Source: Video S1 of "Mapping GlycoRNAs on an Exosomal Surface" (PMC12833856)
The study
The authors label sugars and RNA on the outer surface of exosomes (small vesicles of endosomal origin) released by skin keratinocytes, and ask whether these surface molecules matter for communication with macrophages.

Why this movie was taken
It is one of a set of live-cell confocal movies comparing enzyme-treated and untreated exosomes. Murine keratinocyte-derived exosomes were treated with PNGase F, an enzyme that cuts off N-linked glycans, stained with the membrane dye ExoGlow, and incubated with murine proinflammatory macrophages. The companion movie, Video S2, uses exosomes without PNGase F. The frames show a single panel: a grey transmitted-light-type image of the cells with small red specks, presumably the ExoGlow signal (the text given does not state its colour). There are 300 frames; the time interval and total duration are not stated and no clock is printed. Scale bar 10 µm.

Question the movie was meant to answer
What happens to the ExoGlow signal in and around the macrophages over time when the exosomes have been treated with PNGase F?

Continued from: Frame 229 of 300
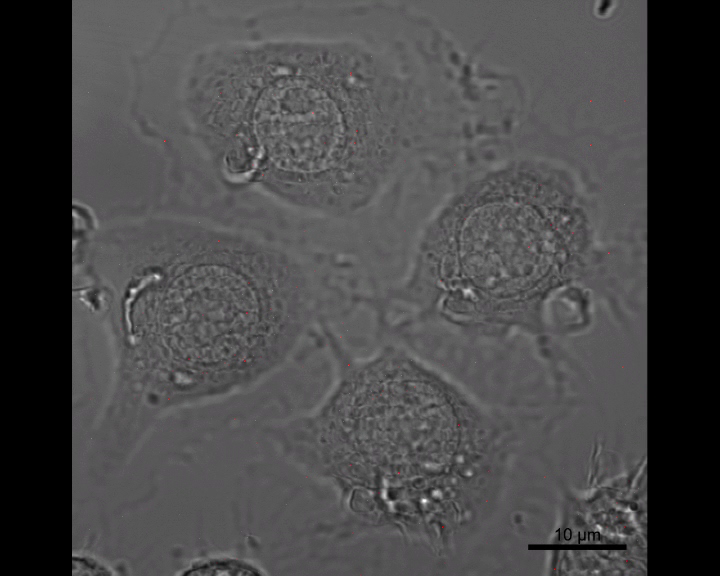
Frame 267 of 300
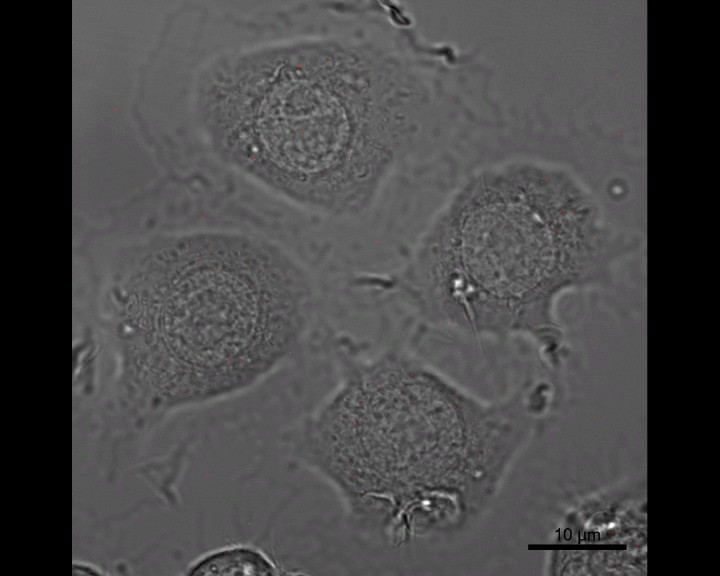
The macrophages are resolving the loops they had formed, and these go to different fates. The upper cell's horseshoe beside the nucleus tightened to a small ring, then vanished within a few frames. The bright, compact body left at the site had been there before the ring closed, so it is more likely a granule the ruffle folded over than a macropinosome sealed from it; whether the ring trapped fluid stays open. The right cell's ring-like cup instead broke open early and gave way to tall folds farther out on its thin lamella, while the margin behind hollowed inward. Those folds have since split into two small curls, so this cup probably did not seal.

The left cell's arch spread into a sheet, then shrank almost flat. The lowest cell lost most of its rimmed vacuoles while its tangle became spikes, a ring and now a forked arch.

An ExoGlow speck lies beside the upper cell's bright body, but such encounters have been fleeting. Specks around the four nuclei are slightly more frequent than in the previous interval, without a clear change in the medium. The rise is too small to call uptake, since a modest focus shift could produce it.

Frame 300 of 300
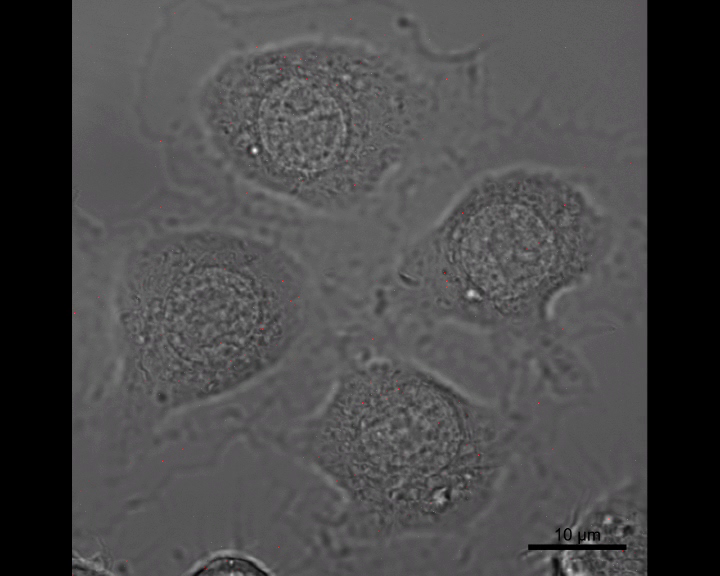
The macrophages finish the movie with most of their tall ruffles folded down, yet they are still spreading thin lamellae, so membrane turnover continues with fewer large folds. The lowest cell's forked arch curled into crowded loops, broke into spikes, then sank quickly into a few small bodies, of which one compact one stands out. That fits membrane folding inward, perhaps trapping fluid, but no sealing is visible. The right cell withdrew its spikes early, leaving its perinuclear body in place, then raised a wavy ruffle on the side facing the left cell that shrank to a remnant. The upper cell's tip ruffles compacted before its lamella spread outward.

The upper cell's bright body stayed compact and unmoved, as a granule would.

ExoGlow specks briefly flank a dark granule at the right cell's margin, but signal stays sparse. Specks around the four nuclei have crept up to about a quarter above their mid-movie low, in every cell and with little change in the medium, yet remain about two fifths below the start. Slow late uptake is possible; a focus shift is as likely. The movie therefore shows no net accumulation of treated exosomes despite active macrophages. Blaming N-glycan loss requires the untreated comparison, since dim label or low dose would look alike.

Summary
Macrophages sample their surroundings by pushing out actin-driven ruffles, some of which can close around fluid as macropinosomes. These four cells stayed in place and kept intact nuclei while remodelling their margins throughout. No time interval is given, so times are frame numbers.

From frames 1 to 59, ruffles repeatedly rose, curled into cups and collapsed, and candidate macropinosomes came and went. The best ruffle-to-vacuole sequences came at frames 66–80: a curled ruffle on the upper cell resolved into rimmed vacuoles, and the lowest cell's folds sank into a crowd of profiles that then separated. By frame 153 that crowd had thinned to a few vacuoles, consistent with shrinkage or fusion, though neither was seen directly. Folding continued through frames 191–267, but less membrane was moving, and loops broke open or vanished without a clear vacuole. By frame 300 most tall ruffles and large vacuoles were gone. ExoGlow stayed sparse, concentrated around the nuclei from the start, and faded before a small late recovery.

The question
With PNGase F-treated exosomes, ExoGlow did not build up. Specks across the field fell from about 155 per frame (frames 1–30) to about 66 (frames 151–210), then rose to about 84 (frames 271–300). They favoured the cytoplasm around all four nuclei, in crescents that persisted from the first frames, and did not outline the cell edges. The fall in the medium as well as in the cells fits bleaching, loss of free exosomes or a focus shift; the late rise around the nuclei could be weak uptake or focus.

In the companion movie with untreated exosomes (Video S2), the same count rose from about 330 to 915 per frame by frames 121–150, then fell to about 470, and label outlined cell margins and fine processes. This agrees with the authors' statement of compromised uptake after PNGase F, and suggests the missing step is binding at the cell surface. It is one field each, and matched dose, labelling and display settings are not shown, so the cause is supported but not proven. Other work points both ways: PNGase F halved vesicle uptake by endothelial cells [PMC9455930] but raised vesicle binding in several other lines [PMC6695415].

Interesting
1. Ruffling declined steadily: the area changing between frames fell from about 4.8% at the start to 1.4% at the end, as tall ruffles gave way to broad lamellae. Untreated Video S2 also loses about half of its movement and its fine processes, so this is probably not specific to de-glycosylated exosomes. A light response, adhesion-driven spreading or focus drift could contribute. I am confident of the decline, not its cause. Image z-stacks with an actin reporter and fluid-phase dextran, with and without exosomes, at varied light dose.

2. Similar-looking cups met different fates. One ruffle left vacuoles (frame 71); others reopened or subsided (frames 80, 267), and a complete 4 µm ring on the upper cell shrank to about 2 µm and vanished (frames 180–189). In other macrophages, blocking PI3K leaves ruffling intact but prevents sealing, so even spherical cups collapse back [PMC8355319]. A separate sealing step may decide the outcome here too. Confidence is moderate because sealing was never visible. Test with a membrane-lipid reporter, dextran and PI3K inhibition.

3. The label that is present sits at fixed intracellular-looking sites. A dark granule beside the upper nucleus was marked in nearly every frame up to 23 and almost none by frames 45–66, though still visible; a dark body in the left cell was marked in about two thirds of frames 119–138. These could be exosomes taken up before recording or autofluorescent lysosomes, fading as they bleach or degrade. I am confident of the sites, not of their source. Test with exosome-free and dye-only controls, plus a lysosome marker.

